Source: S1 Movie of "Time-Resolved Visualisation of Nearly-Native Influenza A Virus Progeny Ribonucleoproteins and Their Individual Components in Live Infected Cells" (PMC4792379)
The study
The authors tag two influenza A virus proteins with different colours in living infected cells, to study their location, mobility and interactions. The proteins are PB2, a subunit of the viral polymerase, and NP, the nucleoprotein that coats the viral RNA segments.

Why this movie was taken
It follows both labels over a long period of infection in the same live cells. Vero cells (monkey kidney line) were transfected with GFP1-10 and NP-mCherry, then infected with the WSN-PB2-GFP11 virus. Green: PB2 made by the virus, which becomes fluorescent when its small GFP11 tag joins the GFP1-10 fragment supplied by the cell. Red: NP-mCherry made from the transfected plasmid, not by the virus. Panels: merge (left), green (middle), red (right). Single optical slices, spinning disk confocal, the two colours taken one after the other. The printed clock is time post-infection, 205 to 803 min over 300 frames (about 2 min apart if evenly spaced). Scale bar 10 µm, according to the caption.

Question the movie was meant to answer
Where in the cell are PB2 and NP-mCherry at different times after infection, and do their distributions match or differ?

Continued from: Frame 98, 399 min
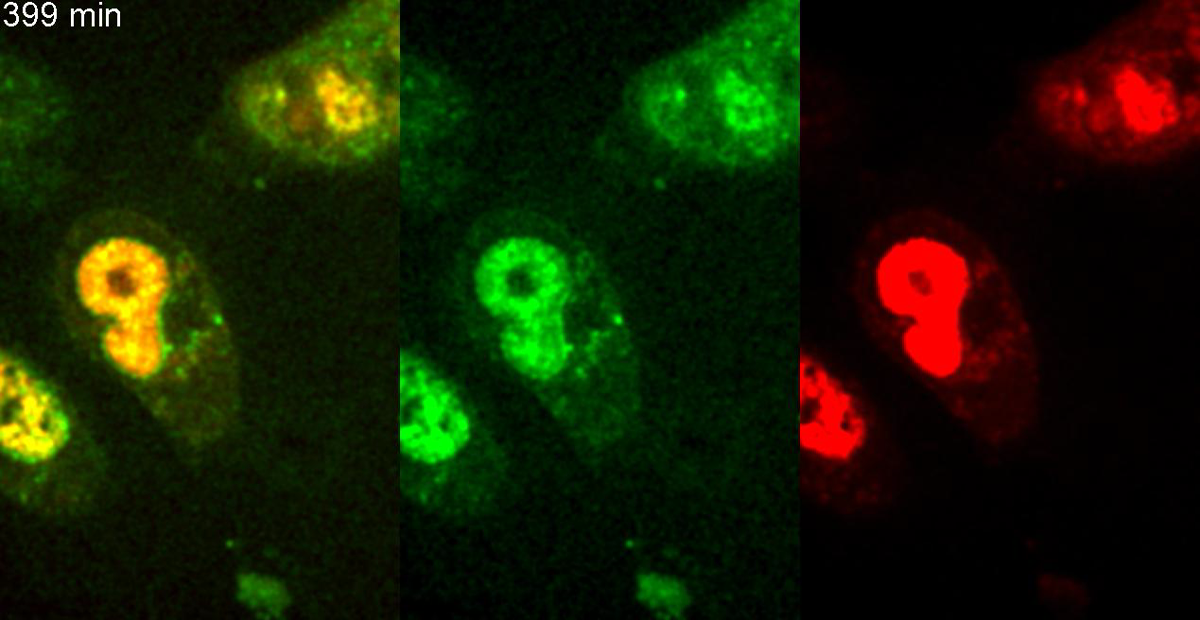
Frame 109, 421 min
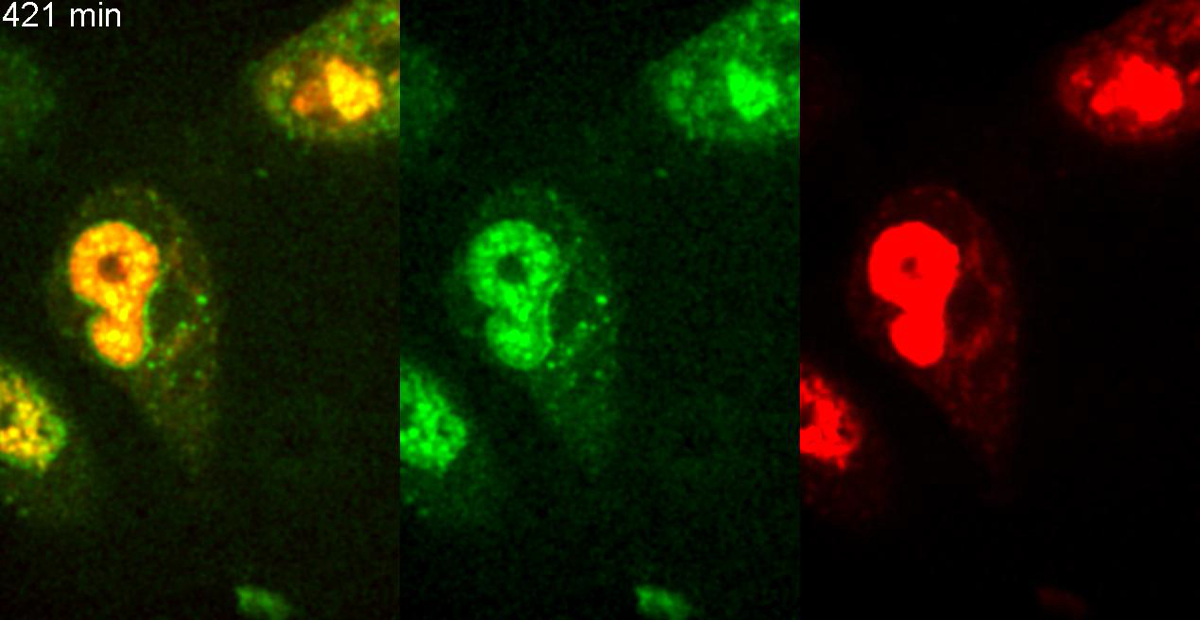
The central cell now carries both proteins more widely through its cytoplasm, strengthening the case for early vRNP export. PB2 puncta fluctuate from frame to frame, but by 421 min several line the outer side of the juxtanuclear hollow and finer ones reach the far cytoplasm. NP-mCherry gradually gathers into strands and patches around the same hollow, with faint specks near the cell margin. This pattern could be vRNPs on Rab11 membranes around an organelle or vacuole that excludes both proteins. The match is partial: a third to a half of the PB2 puncta sit on NP peaks, but most of the brightest still lack equally bright NP. Nuclear PB2 is more granular and somewhat dimmer, but the NP-rich nucleus dims too, so this drop does not measure export.

In the edge cell the NP mass grows by about half, absorbs the adjacent NP-containing body and takes on a smooth, lobed outline. PB2 fills only its core, with small round gaps, so the proteins do not concentrate equally. Growth with a smooth edge fits a nuclear compartment that is re-forming and importing NP; condensed chromatin in a dying cell could look similar, and without a lamin or DNA marker neither is settled.

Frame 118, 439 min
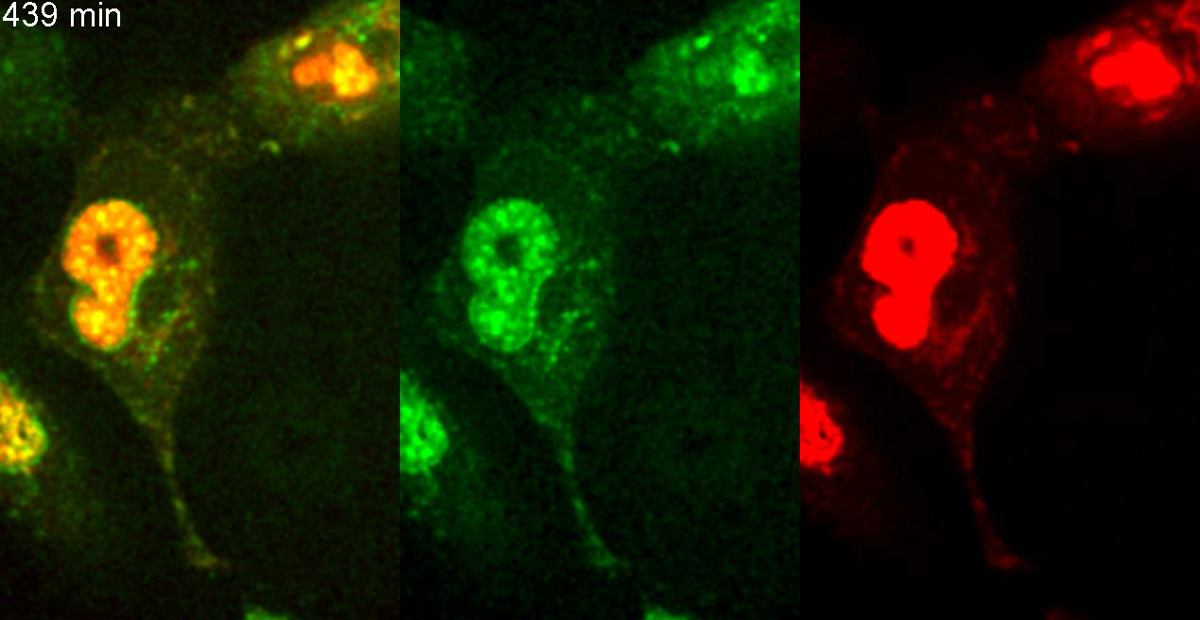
The central cell now carries PB2 and NP-mCherry out to its periphery, the broadest shared distribution so far. Both proteins appear in a thin tail that becomes visible from about 427 min and ends in a small foot, and in a speckled margin reaching toward the edge cell. Thin processes filled with both proteins fit vRNPs travelling outward, but diffuse protein would also fill them. The cell may be extending these processes, yet the edge cell's flat border emerges at the same time, so a focal plane closer to the substrate probably contributes.

Beside the nucleus, the few bright PB2 puncta peak near 425 min, then give way to finer, more numerous specks and short strands around the hollow. NP-mCherry lies in the same region, still without consistent dot-for-dot matching. Most of both proteins remains nuclear.

The edge cell keeps its lobed NP mass with PB2 in only part of it. Its flat border, now in view, shows that it is still spread and attached, so its fate remains open.

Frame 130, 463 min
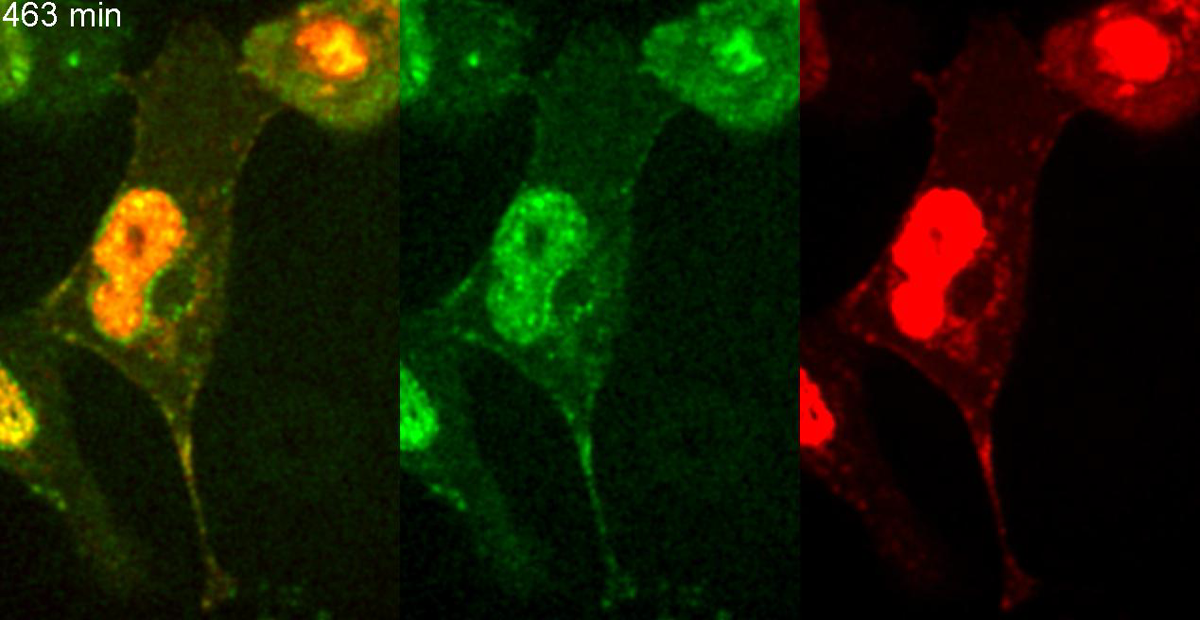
The central cell is changing shape while carrying both viral proteins outward. The speckled margin reaching toward the edge cell becomes a continuous thin sheet with taut, concave borders by 455 to 463 min, and a pointed process sharpens toward the NP-rich cell. The nucleus shifts away from that neighbour and the tail lengthens, so the cell is probably moving or pulling between adhesions, though focus near the substrate also sharpens its edges. PB2 and NP-mCherry both mark these borders and the tail, while the sheet's interior stays dim and smooth. Edge enrichment fits vRNPs nearing the plasma membrane, but thicker cytoplasm there could look the same.

The juxtanuclear hollow rounds into a clearer, vacuole-like space bordered by NP patches and PB2 specks. Their fine patterns begin to coincide here: by 463 min about half of the PB2 puncta, including most of the brightest, sit on clear NP peaks. That is what particles carrying both proteins would look like. Most of both proteins remains nuclear.

PB2 specks and fainter NP now reach into the NP-rich cell's process, suggesting export there too. In the edge cell the NP mass rounds into a single smooth body with PB2 only in its core, while PB2 and NP elsewhere in the cell brighten as it draws in. A re-formed nucleus or a dying cell's condensed one could each look like this.

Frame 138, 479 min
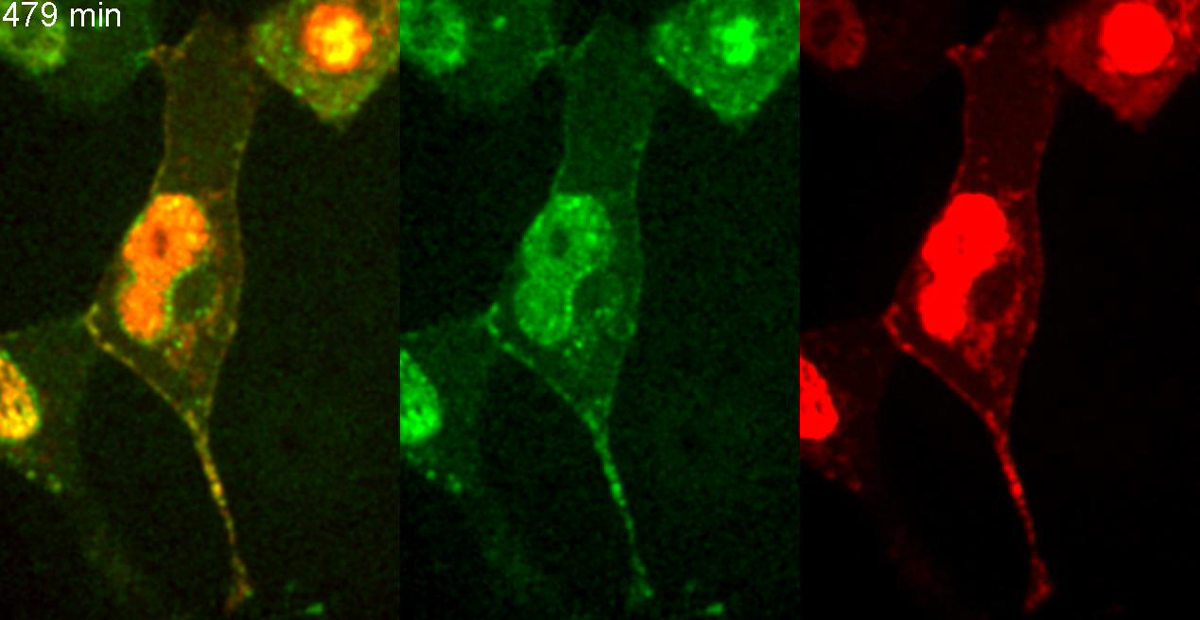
The central cell now concentrates PB2 and NP-mCherry along its margin. Both mark a sharper line on the concave border facing the NP-rich cell, up the sides of the narrowing sheet, and along the tail, which takes on a beaded look. Around the hollow the two proteins now also match closely, spot by spot: more than half of the PB2 puncta, and four of the five brightest, carry strong NP. The exception is a row of PB2 beads against the nucleus, where saturated NP hides any partner. This strengthens the case that vRNPs bearing both proteins reach the cytoplasm and the cell cortex, where other work places assembly and budding. However, steep or thickened edges in a contracting cell could also concentrate signal, and no budding is visible.

The sheet narrows steadily while nucleus, hollow and tail foot shift the same way relative to the neighbouring nucleus, so the cell is probably moving and pulling inward. Its nuclear PB2 ends dimmer and smoother, but NP saturation and focus prevent measuring export.

A further cell has entered view beside the sheet, PB2-rich and NP-poor and so probably the one that left around 313 min. Its PB2 is still mainly nuclear but also fills its cytoplasm.

The edge cell becomes more angular, its PB2 core compacts, and PB2 puncta appear near its border with weaker NP.

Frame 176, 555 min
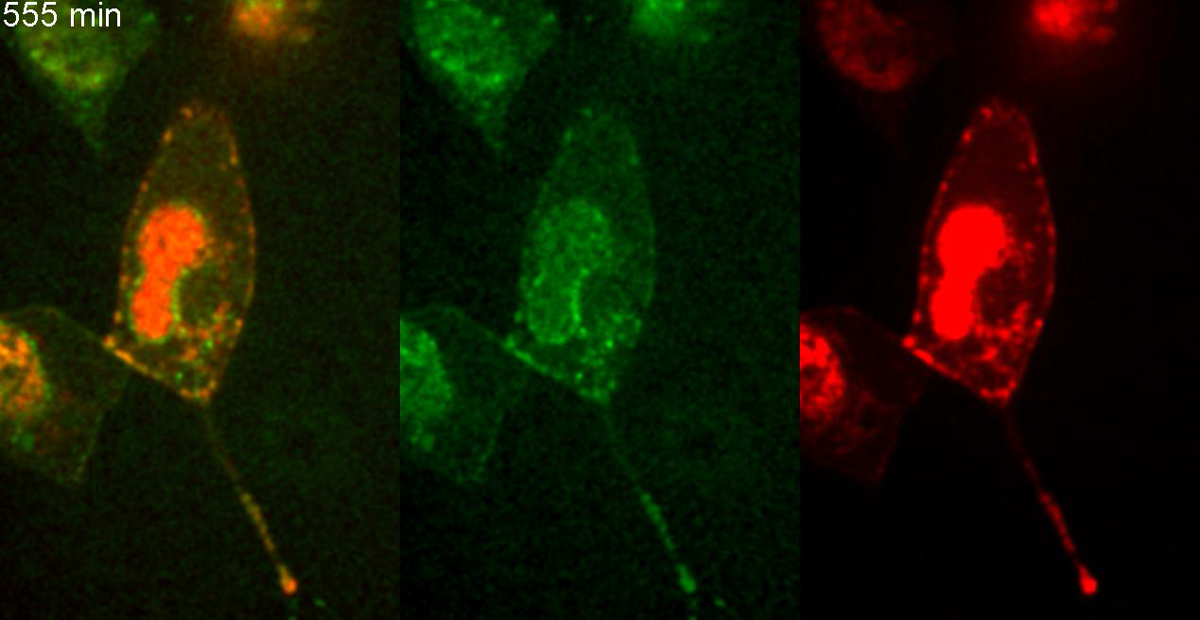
The central cell is now sending viral protein to its cortex while it retracts. The sheet toward the edge cell narrows to a point by 505 min, then draws back into a blunt end. Around the margin, NP-mCherry resolves into separate beads that persist and spread around most of the outline. Thickened edges alone would not readily produce beads, so vRNP clusters under the plasma membrane are now more likely, though budding is not visible. PB2 matches NP closely around the hollow, along the border facing the NP-rich cell and in the tail; around the rest of the cortex it is fainter than NP. A few bright PB2 puncta still lack NP.

Its nuclear PB2 falls by about 40%, from roughly three times to under twice the cytoplasmic level, and the nucleolar gap fades, while NP stays saturated. The PB2-rich, NP-poor neighbour loses about 30% of its nuclear PB2 over the same period, so the decline is not special to a cell full of NP-mCherry. PB2 export probably contributes, with reduced import or bleaching possible; the large nuclear NP pool may be mostly plasmid-made protein outside vRNPs. The NP-rich nucleus also loses PB2 contrast, and its NP breaks into coarse patches.

The tail straightens into a probable retraction fibre ending in an NP-rich bulb. The edge cell loses its spread outline by 491 min and blurs, probably rounding above the focal plane, consistent with dying.

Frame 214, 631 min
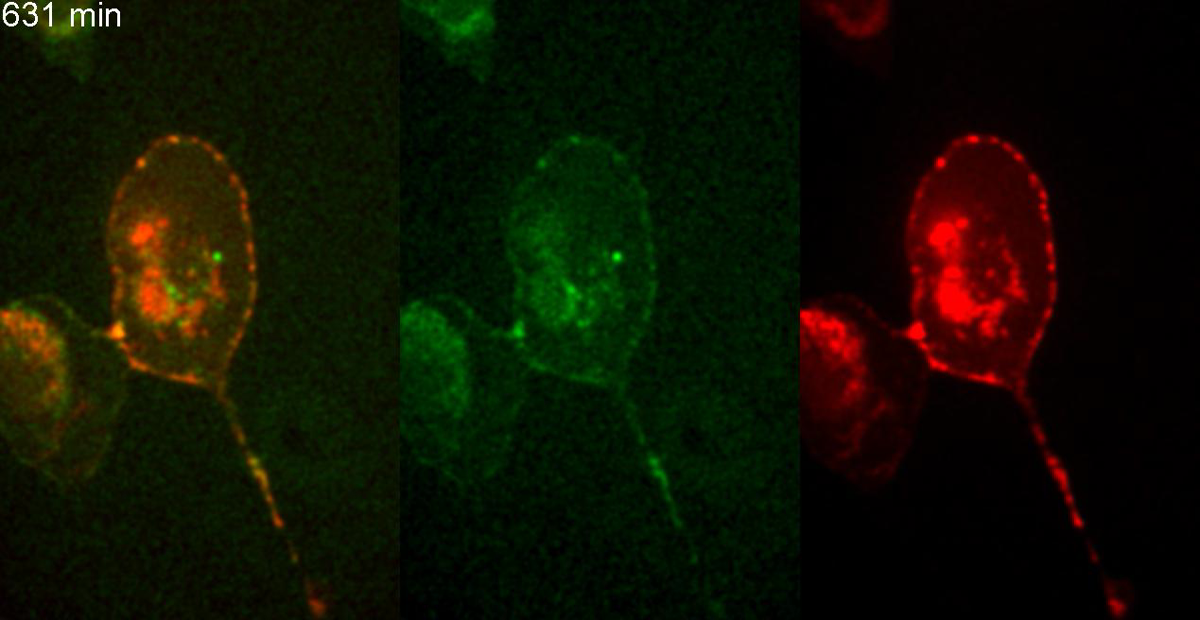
The central cell gradually loses its compact nuclear NP-mCherry store. The bright part of the lobed nucleus shrinks from about 595 min, is about a third smaller by 621 min, and is reduced to two irregular clumps by 631 min, with brief recoveries on the way. Diffuse NP in the cytoplasm does not rise. The edge cell's earlier loss of confinement took about four minutes and filled its cytoplasm, so this is a different process. The cell's blunt upper end rounds up over the same period, so the nucleus lifting partly out of the optical slice probably explains much of it, with slow loss or shrinkage of the nuclear pool also possible. PB2 gives little help, since its nuclear contrast was already low.

NP beads persist at the cortex and become denser, with fainter PB2 alongside. Both proteins also concentrate at the contact with the NP-rich cell, supporting cortical vRNP delivery without showing budding. A bright PB2 punctum without matching NP comes in and out of view at the outer rim of the hollow from about 587 min, so the two distributions still differ in places.

The tail stays attached and beaded. In the NP-rich cell, NP forms cytoplasmic strands around a patchy nucleus, suggesting continued export.

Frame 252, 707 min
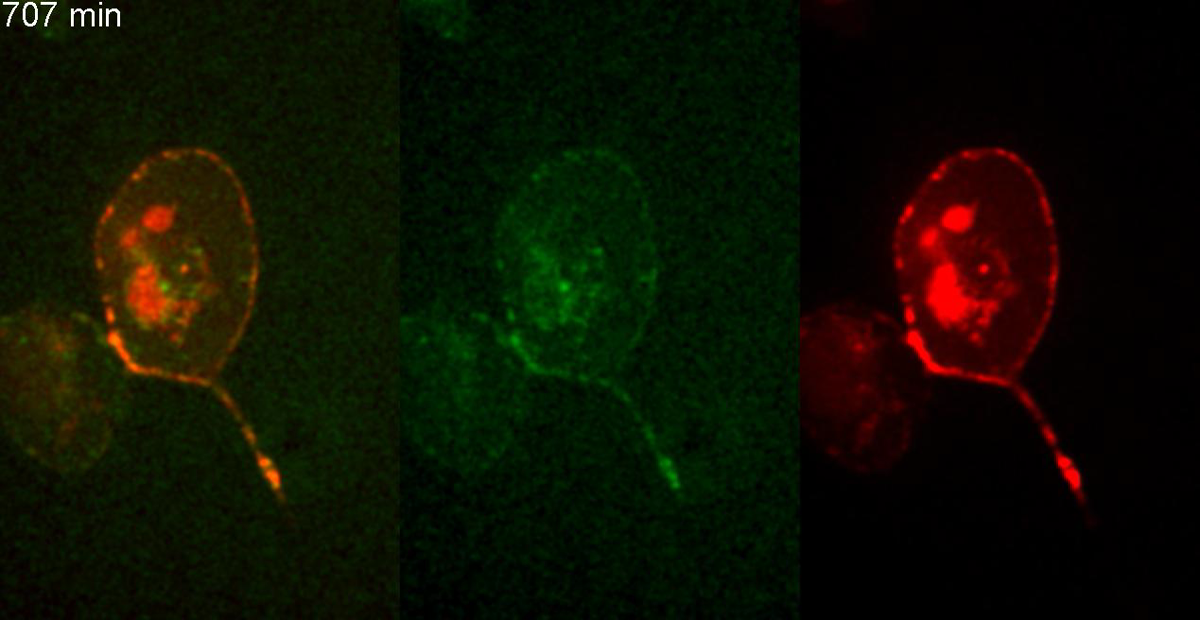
The central cell has entered a late state, rounded, with viral protein still at its cortex and no compact nucleus back in view. Its remaining nuclear NP-mCherry waxes and wanes about twofold, larger at 645 and 679 min and smaller at 657 and 689 min, while cytoplasmic NP does not rise. Reversals like these show a lobed remnant moving through the optical slice more than protein being released. One change is progressive: beside the upper clump, a small NP body that stands clear by about 657 min grows almost threefold in area by 705 min and rounds up, with PB2 hardly above the cytoplasm. It may be a bleb or fragment of the nucleus filled with NP outside vRNPs, or an aggregate.

NP remains beaded around much of the cortex, with fainter PB2, and both proteins line the border by the NP-rich cell. vRNPs may be held there, but budding remains unseen. The bright PB2 punctum without NP stays by the hollow through most of 645 to 675 min; a similar one flickers near the cortex from 681 to about 701 min, perhaps the same one in and out of the slice.

The tail's tip leaves the slice by 643 min, returns briefly near 683 min and leaves again, so it is probably still attached. Later the tail bends, with both proteins concentrated along part of its shaft. The NP-rich cell loses nuclear contrast mainly around 643 to 657 min, then rounds and dims; decline or lifting from focus could explain this.

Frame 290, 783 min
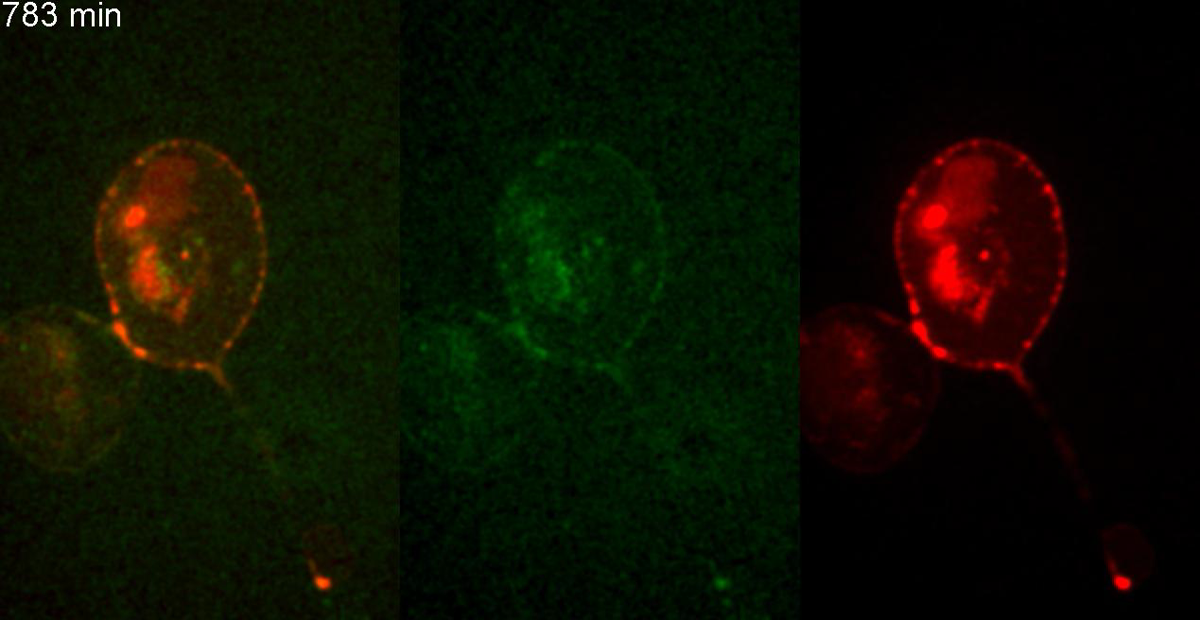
The central cell keeps viral protein at its cortex while one nuclear remnant swells. The PB2-poor NP-mCherry body grows from the small one seen at 705 min to nearly twice that area by 759 min, becoming a smooth sphere, and its total NP signal rises with it. It therefore gains NP rather than being diluted, while the neighbouring clumps dwindle. It stays round through 777 min, then within six minutes flattens into a dim, irregular patch covering a larger area. Filling followed by sudden collapse fits a membrane-bounded nuclear bleb or fragment that finally failed, and argues against a solid aggregate; a change in the slice could contribute. PB2 in it is no higher than in the cytoplasm, so this NP is probably outside vRNPs, as expected of excess plasmid-made protein.

NP beads remain along the cortex and PB2 stays faint there, with both enriched at the contact with the NP-rich cell; vRNPs may be retained there, but budding is not visible. A bright PB2 punctum without NP sits almost still near the cortex from 717 to 763 min, then is gone.

The tail straightens and again shows its distal end, with NP and weaker PB2 in a bright tip beside a faint round body. Its shaft dims and recovers between 777 and 783 min, which is a focus effect.

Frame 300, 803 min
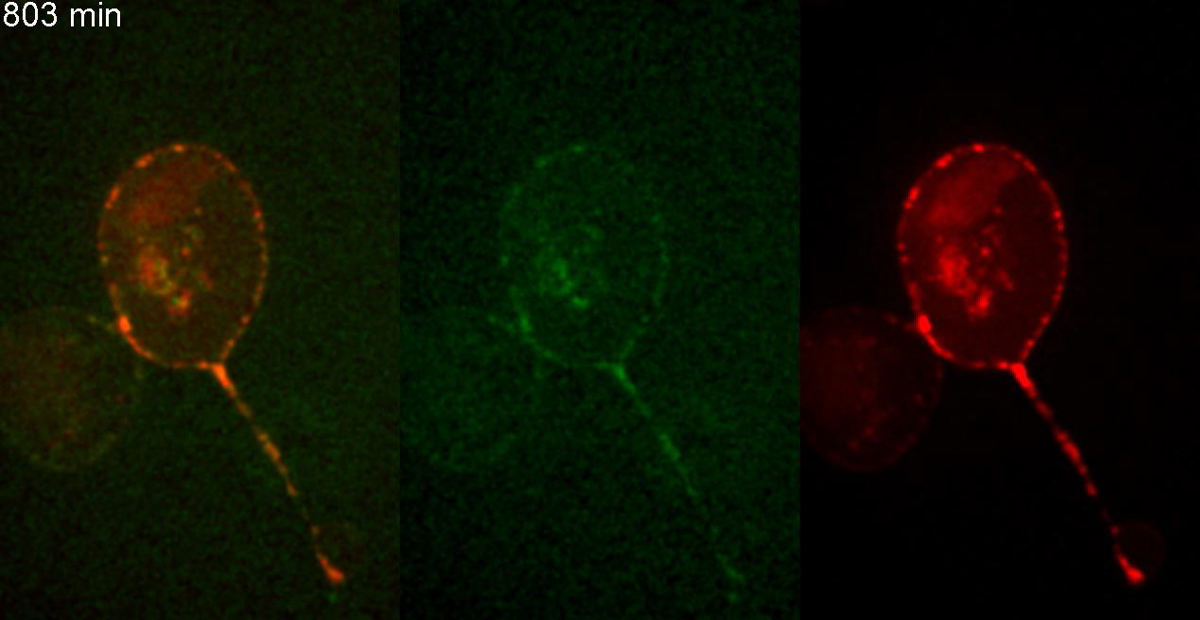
The central cell ends the movie with PB2 and NP-mCherry held at its cortex and along an intact tail. NP beads persist around the outline with fainter PB2, and the tail's shaft brightens from 787 min into a beaded line carrying both proteins. Its tip vanishes at 793 min and returns by 797 min, so these swings reflect focus rather than loss of the tail.

The compact NP body beside the collapsed sphere fades into the smooth, pale patch by 793 min and stays gone. It may have dispersed, but the tail sharpens as this happens, so a changed optical slice is at least as likely. The lower clump resolves into strands and dots with partly matching PB2, so it may include RNP-bearing cytoplasmic membranes as well as nuclear remnants.

Overall, both proteins move from a shared nuclear pool to cytoplasm and cortex, but NP stays in some places poor in PB2, as expected if plasmid-made NP exceeds what vRNPs incorporate. Budding is never visible.

